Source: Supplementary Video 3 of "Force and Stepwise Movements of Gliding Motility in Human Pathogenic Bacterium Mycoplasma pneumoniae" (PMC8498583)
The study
The authors examine binding, motility and force in two strains of this small, wall-less human pathogen, M129 and FH. They use optical tweezers on bead-carrying cells and, separately, phase-contrast imaging of cells on glass. The species binds sialylated oligosaccharides, and its motility machinery lies at one cell pole.

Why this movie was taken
It shows the M129 strain in the comparison of the two strains; a separate movie shows FH. Cells in buffer with glucose were put into a tunnel chamber whose glass carries sialylated oligosaccharides, unbound cells were washed away, and the bound cells were filmed at 37°C. Single phase-contrast panel, no fluorescent marker; no bead is mentioned for this movie. The caption mentions no added free sialyllactose. The movie has 100 frames and plays at 5 × speed; the frame interval is not stated, and no clock or scale bar is visible in the first and last frames.

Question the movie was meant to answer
How do M129 cells bound to this surface behave over time, and does behaviour differ from cell to cell?

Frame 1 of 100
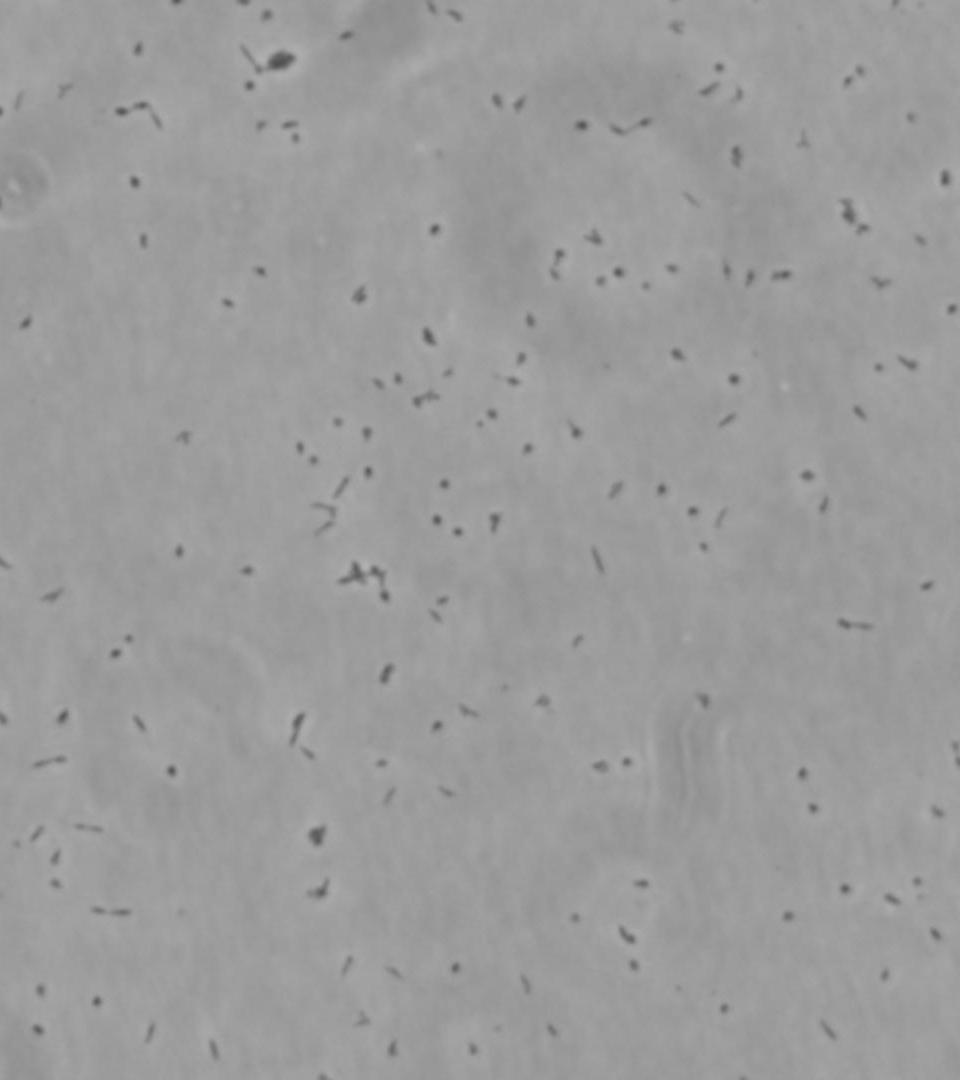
Mycoplasma pneumoniae has no peptidoglycan wall, so its membrane and internal cytoskeleton set its shape, and its machinery for holding and moving is concentrated in an attachment organelle at one pole. From other work, P1 adhesin complexes with P40/P90 on that organelle bind sialylated oligosaccharides, the sugars this airway pathogen meets on host epithelium. Gliding cells normally lead with this pole, probably as many adhesins repeatedly catch, pull and release the sugars, driven by a core inside the organelle. Glucose in the buffer lets glycolysis supply ATP. Gliding therefore needs a balance: bonds must hold the cell yet let go in turn. The movie asks how M129 cells strike that balance, and whether all do so alike.

At the start, well over a hundred cells remain after the wash, scattered mostly as singles, with some pairs, bent chains and small clumps. Some cells are slim rods, probably lying along the glass, while others are compact and dense, perhaps rounded, standing partly upright or more than one cell together. Phase contrast does not resolve the organelle here, so the leading pole cannot be assigned. One frame shows retention, not movement; gliders and stationary cells can only be separated by following their positions.

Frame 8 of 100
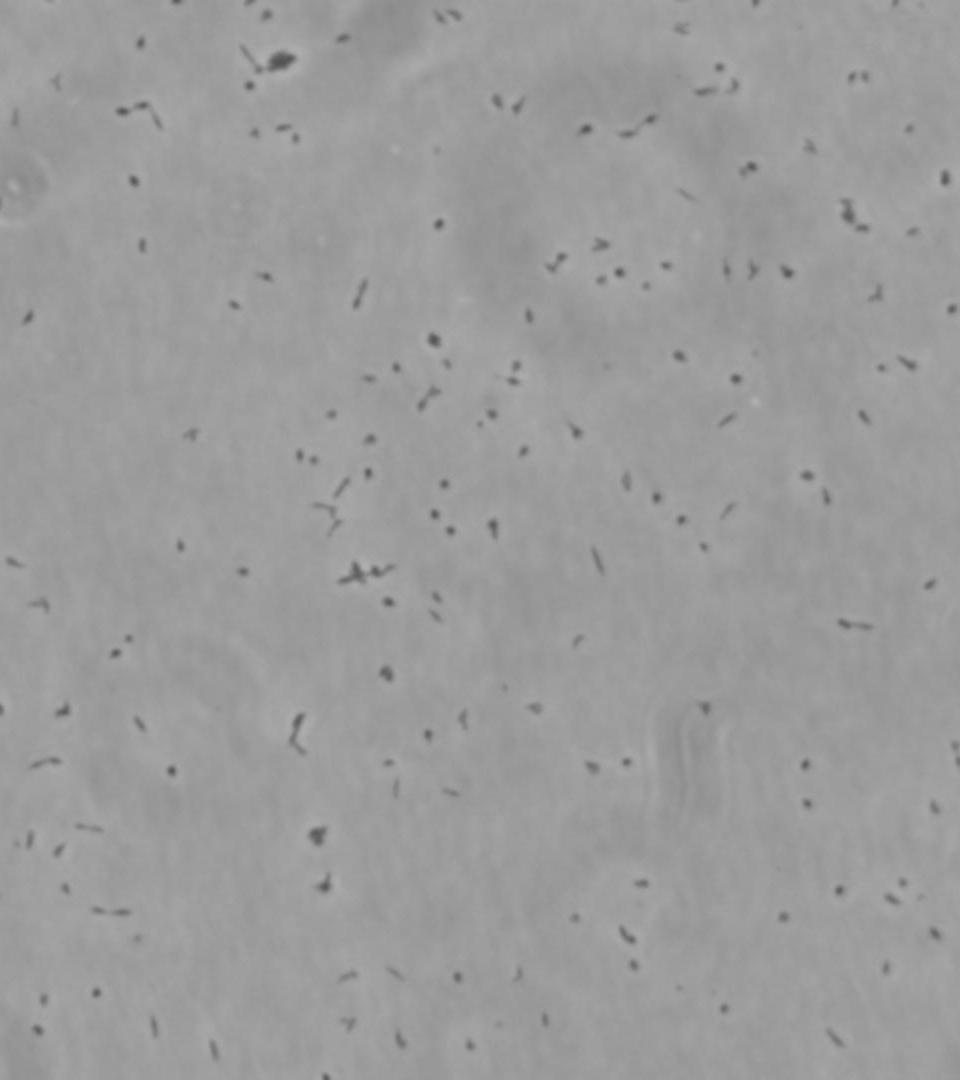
The M129 cells are already splitting into movers and holders. Many singles and pairs have shifted by roughly half a body length to a full one, each in its own direction, while neighbours such as several slim rods, a straight two-cell chain and much of the large clump keep their places. Those fixed cells rule out stage drift, and the scattered directions argue against flow, so gliding is the likely cause: adhesins catching, pulling and releasing sugars. Part of the movement is turning; several cells pivot with little travel, perhaps held at one point.

Shape changes partly settle the earlier question about compact bodies. One dense body opens early into a longer, two-part form and another pair swings round, while an elongated pair becomes compact. At least some are therefore probably two touching cells or one cell changing its tilt. At the clump's edge, one cell separates from its neighbours. The holders may be bound too tightly to cycle, or simply paused; this interval cannot distinguish these.

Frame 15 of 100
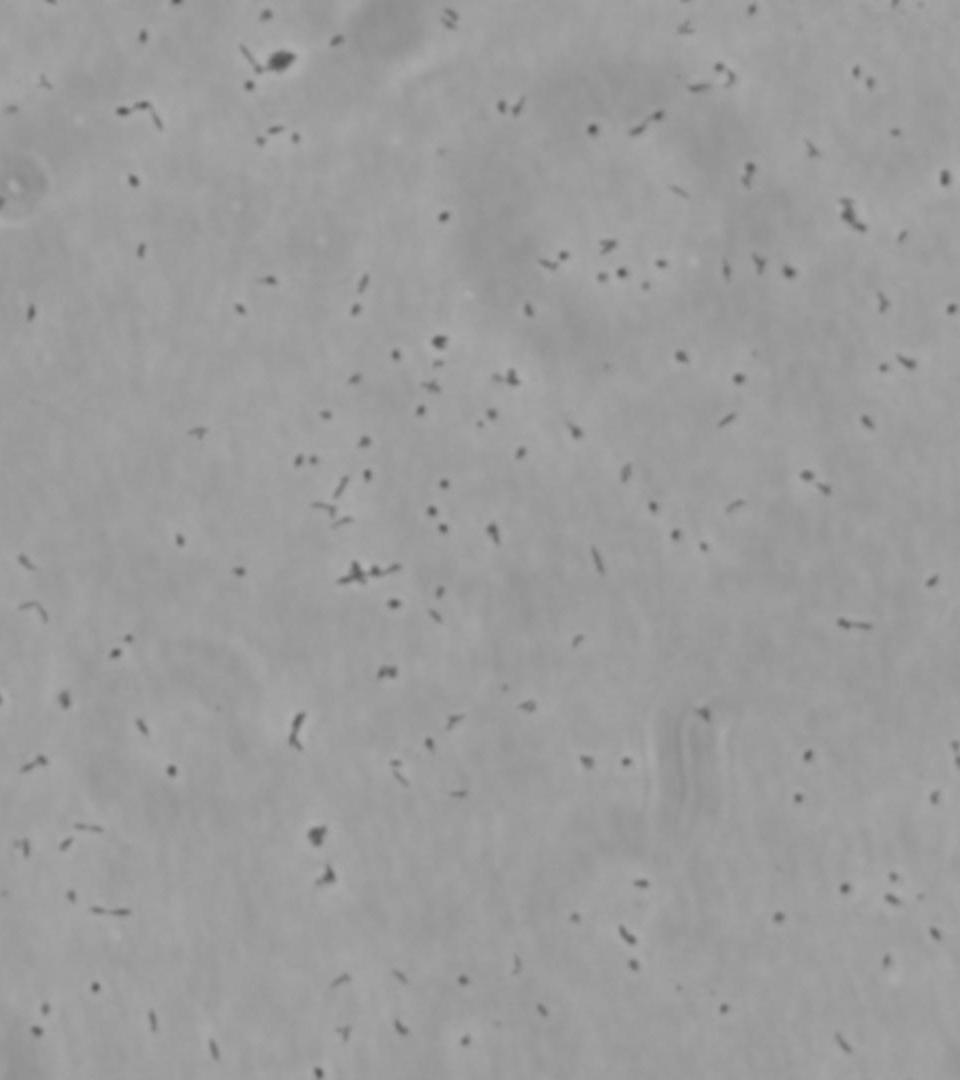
The M129 cells keep gliding individually, and contacts between them are now being broken and made. A straight two-part body among the scattered cells, joined by a narrow waist, divides into two shorter pieces with a clear gap between them, and a bent pair nearby comes apart late and abruptly; a third angled pair also parts. This supports the idea that some elongated bodies are two cells. Their adhesins probably pull on the sialylated glass in different directions until a weak contact or thin membrane link gives way. In other work on this species, gliding by the older organelle helps carry the new one to the opposite pole before division (PMC2759538), but these frames cannot tell late division from touching cells parting. Elsewhere, a compact body begins to open into two side-by-side units, while two previously separate cells draw close.

Beside that closing pair, a blurred cell sharpens briefly, jumps to and fro from frame to frame and blurs again. It is probably loosely tethered or drifting just above the glass, so not every cell in view is firmly bound.

The large clump core, the straight two-cell chain and several slim rods again stay put. A second still interval makes a brief pause less likely for them, though tight binding and an inactive motor remain possible.

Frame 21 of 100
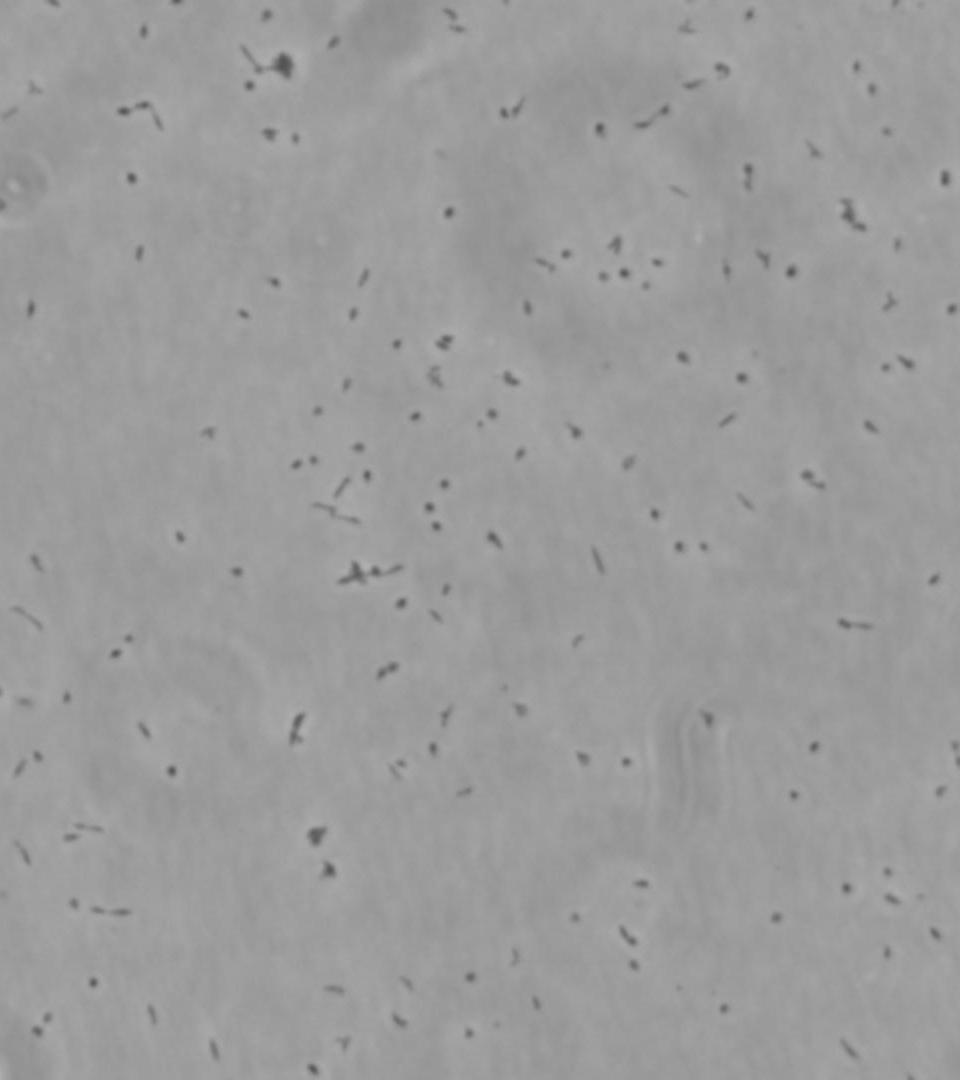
The M129 cells keep gliding over short distances, and turning now looks like a large part of what some of them do. One slim rod among scattered singles swings through most of a right angle, fastest at first and then continuing in the same direction, while its centre moves about half a body length. A cell jiggling on a loose tether should swing back and forth. Here the front end travels about as far as the centre and the rear swings wider, with no point staying put, so the rod is probably gliding round a tight curve behind one pulling pole, with its tail following.

Contacts still change both ways. A bent two-part body separates into two cells, while elsewhere two neighbours close into one compact body and another pair of rods becomes aligned end to end. Such joining favours chance encounters between independently moving cells over attraction, though touching cells may then stick.

The large clump core, the straight two-cell chain and several rods remain in place beside these movers, so the difference between cells is persisting under shared conditions.

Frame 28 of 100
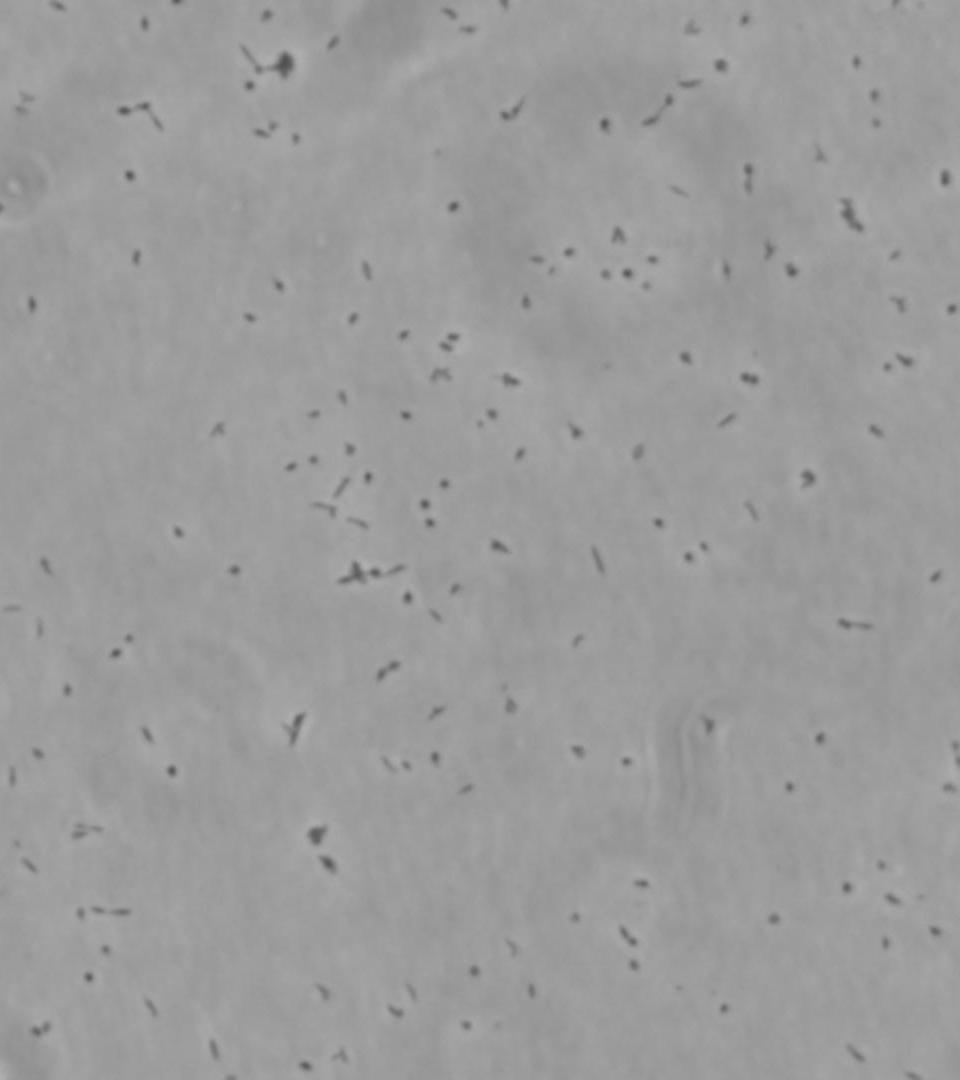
The M129 cells keep pulling linked bodies apart while others join, so the number of separate bodies on the glass hardly changes. A long bent body near one edge becomes two rods pointing in clearly different directions, and a two-part body in the ring of scattered cells opens a gap. A compact body resolves into two neighbours, and another spreads into a V. Each partner probably has its own working adhesion pole, so independent pulling strains the weak link between them. Not every pair yields, since one extended pair folds into a compact form, with its parts still together.

One cell behaves differently. It appears blurred in open space, sharpens, shifts to and fro, then blurs again while crossing about three body lengths, and touches a stationary single by the last frame. It covers up to about a body length between successive frames, whereas bound gliders cover less than a fifth of one. That speed and the changing focus point to a cell drifting or loosely tethered above the glass, not a fast glider.

The large clump core, the straight chain and several rods still hold. Their persistence makes short pauses increasingly unlikely, though weak motors and over-tight adhesion remain indistinguishable.

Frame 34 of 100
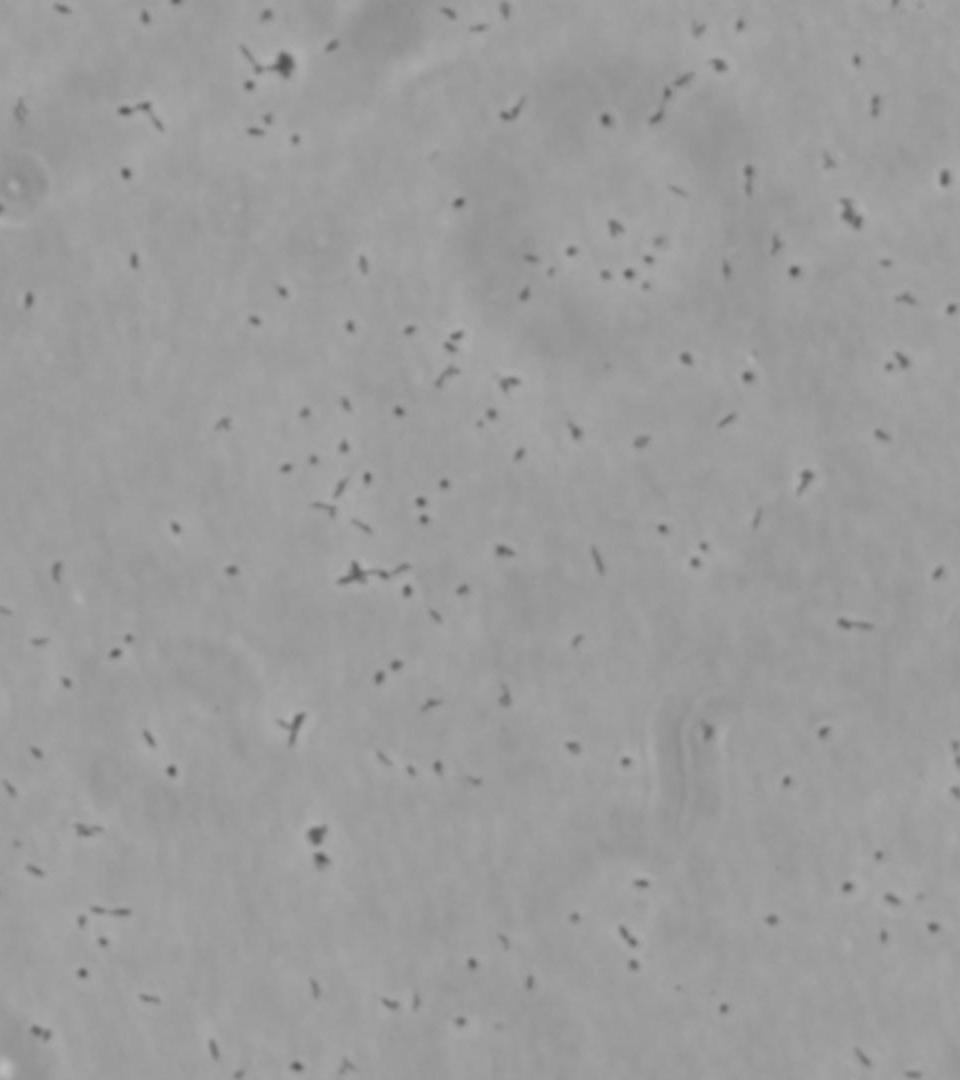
The M129 cells keep gliding and turning, and contacts form about as often as they break. Two singles near one edge close into an end-to-end pair, and a lone rod draws up to a nearby chain. Meanwhile, an elongated pair parts into two cells. Independent gliding through crowded patches would produce both outcomes.

A cell also seems to arrive from the buffer. Beside one of the ring cells, a faint blurred body appears and becomes clearer over the last frames, with no neighbour dividing to supply it. It is probably a cell coming down to the glass as its adhesins begin to catch sugars.

Linked bodies change shape without parting: an arched one straightens progressively, a compact one extends, and another pair becomes compact. Their partners probably pivot around a flexible contact as their adhesins pull, though tilt could contribute. The isolated slim rod swings through vertical to the opposite slant while travelling about half its length, and its front end moves as far as its centre, again suggesting gliding round a tight curve.

The straight chain and several rods still hold. The large central clump keeps its place, but a cell in its side arm shifts from compact to elongated, so staying bound need not mean every member is inactive.

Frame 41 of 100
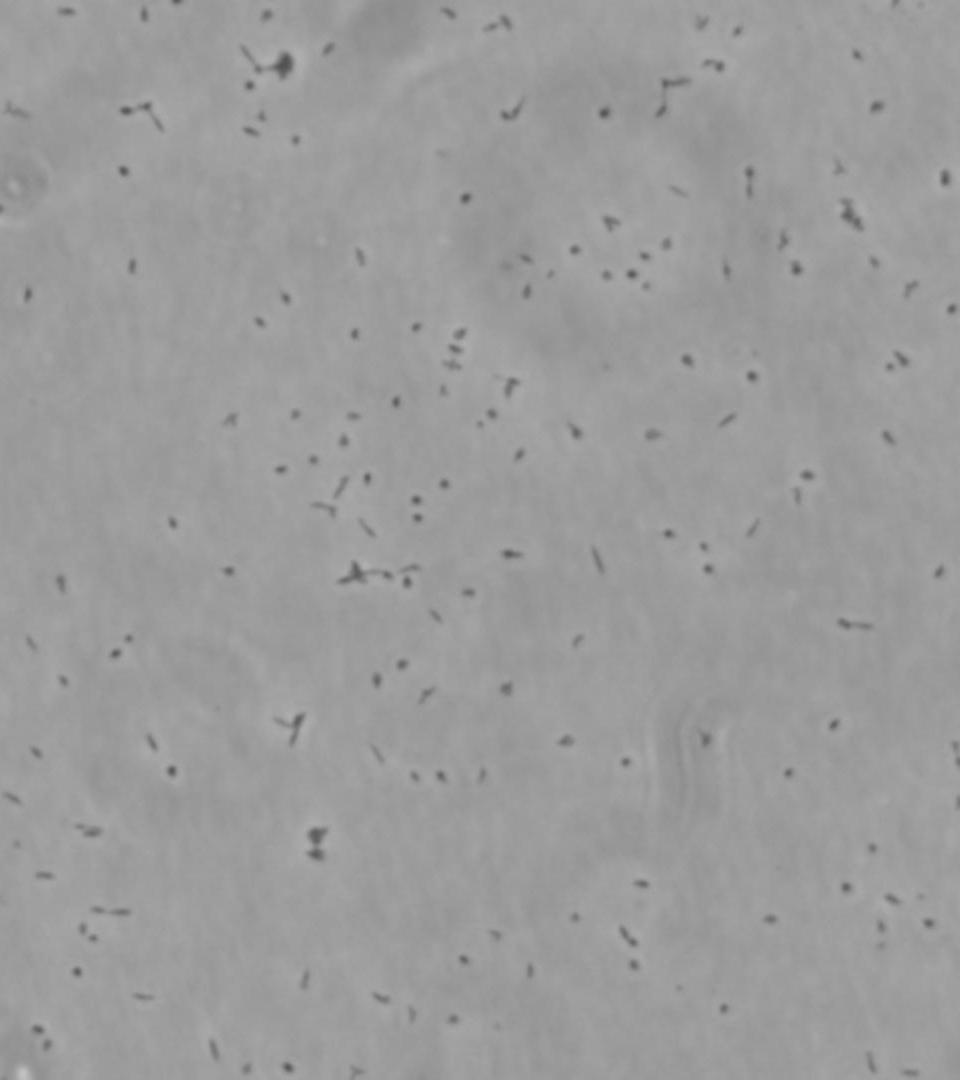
The M129 cells keep pulling on one another's contacts, and the way these give way suggests a threshold: a bent pair among the central scattered cells stays joined for the first few frames, then becomes two cells crossing at different angles with a gap between them. Gliding adhesins probably load the junction until it yields, although separation alone does not tell us whether it was the last link of a division. Another elongated pair splits into two cells, while a single closes on the dense clump beside it.

A chain of linked cells folds into a sharp right angle without breaking, which fits pivoting at a flexible contact. Turning goes with travel: the isolated slim rod turns only slightly this time and moves over half its length, and another elongated body turns through about 60° while also moving over half its length.

The large central clump again keeps its core in place while the outermost cell of its side arm shifts, strengthening the view that bound groups contain active members. The straight two-cell chain and several slim rods still hold, so the split between movers and holders persists, with its cause unresolved.

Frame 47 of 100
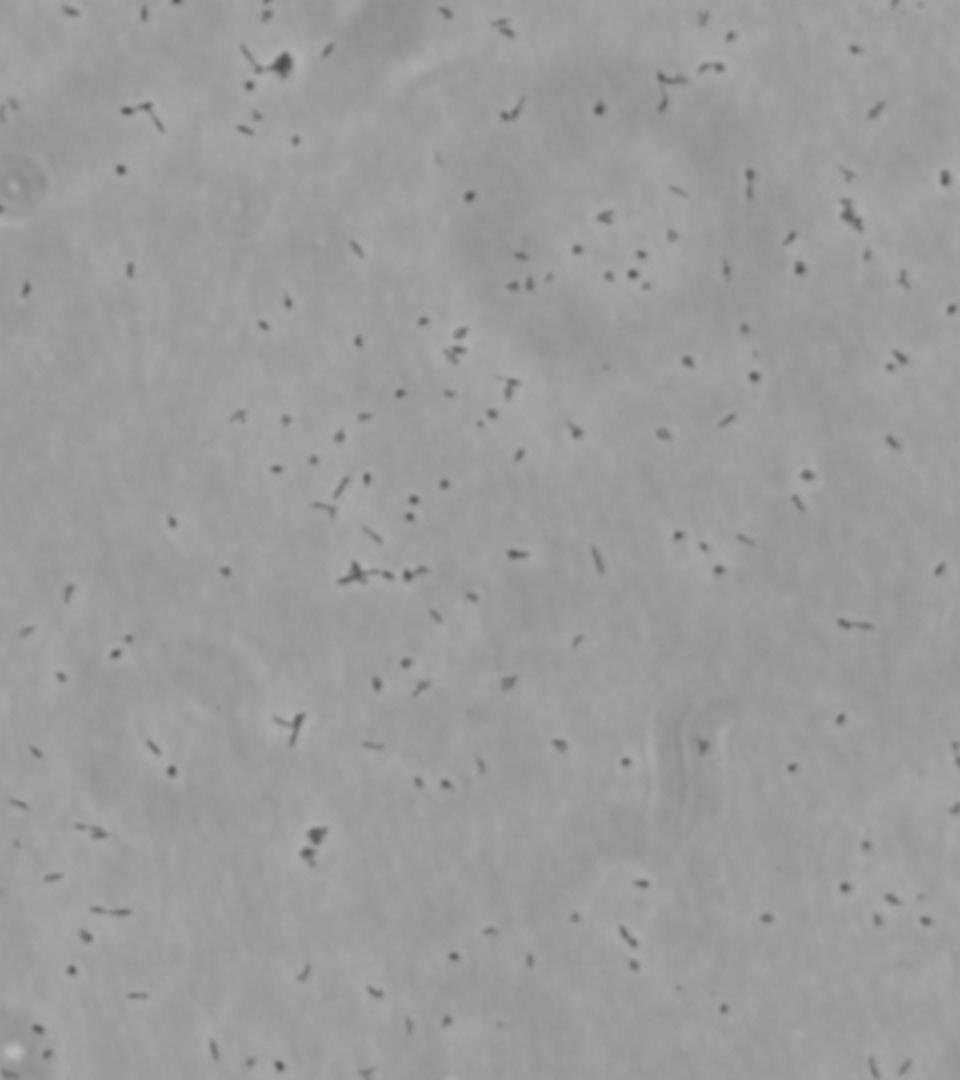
M129 cells are again being captured by the glass as well as gliding on it. Near the ring of scattered cells, a blurred cell sharpens as it closes on a neighbour, then stays beside it. It was probably loosely held above the focal plane until more adhesins caught sialylated sugars. Another cell appears late in open space with no visible approach and is already shifting more than half a body length between frames, faster than any glider, so it has probably come close to the glass without being held firmly.

The isolated slim rod swings nearly a right angle over successive frames without reversing, while travelling about two-thirds of its length with one end always ahead. This favours motor-driven gliding round a tight curve over passive jiggling.

Contacts mostly form here: two cells of a three-rod stack converge, a close pair near one edge becomes compact, and a single swings onto the far end of the large clump's side arm. The clump's core, the straight chain and several rods still hold, so nearby activity does not appear to release them.

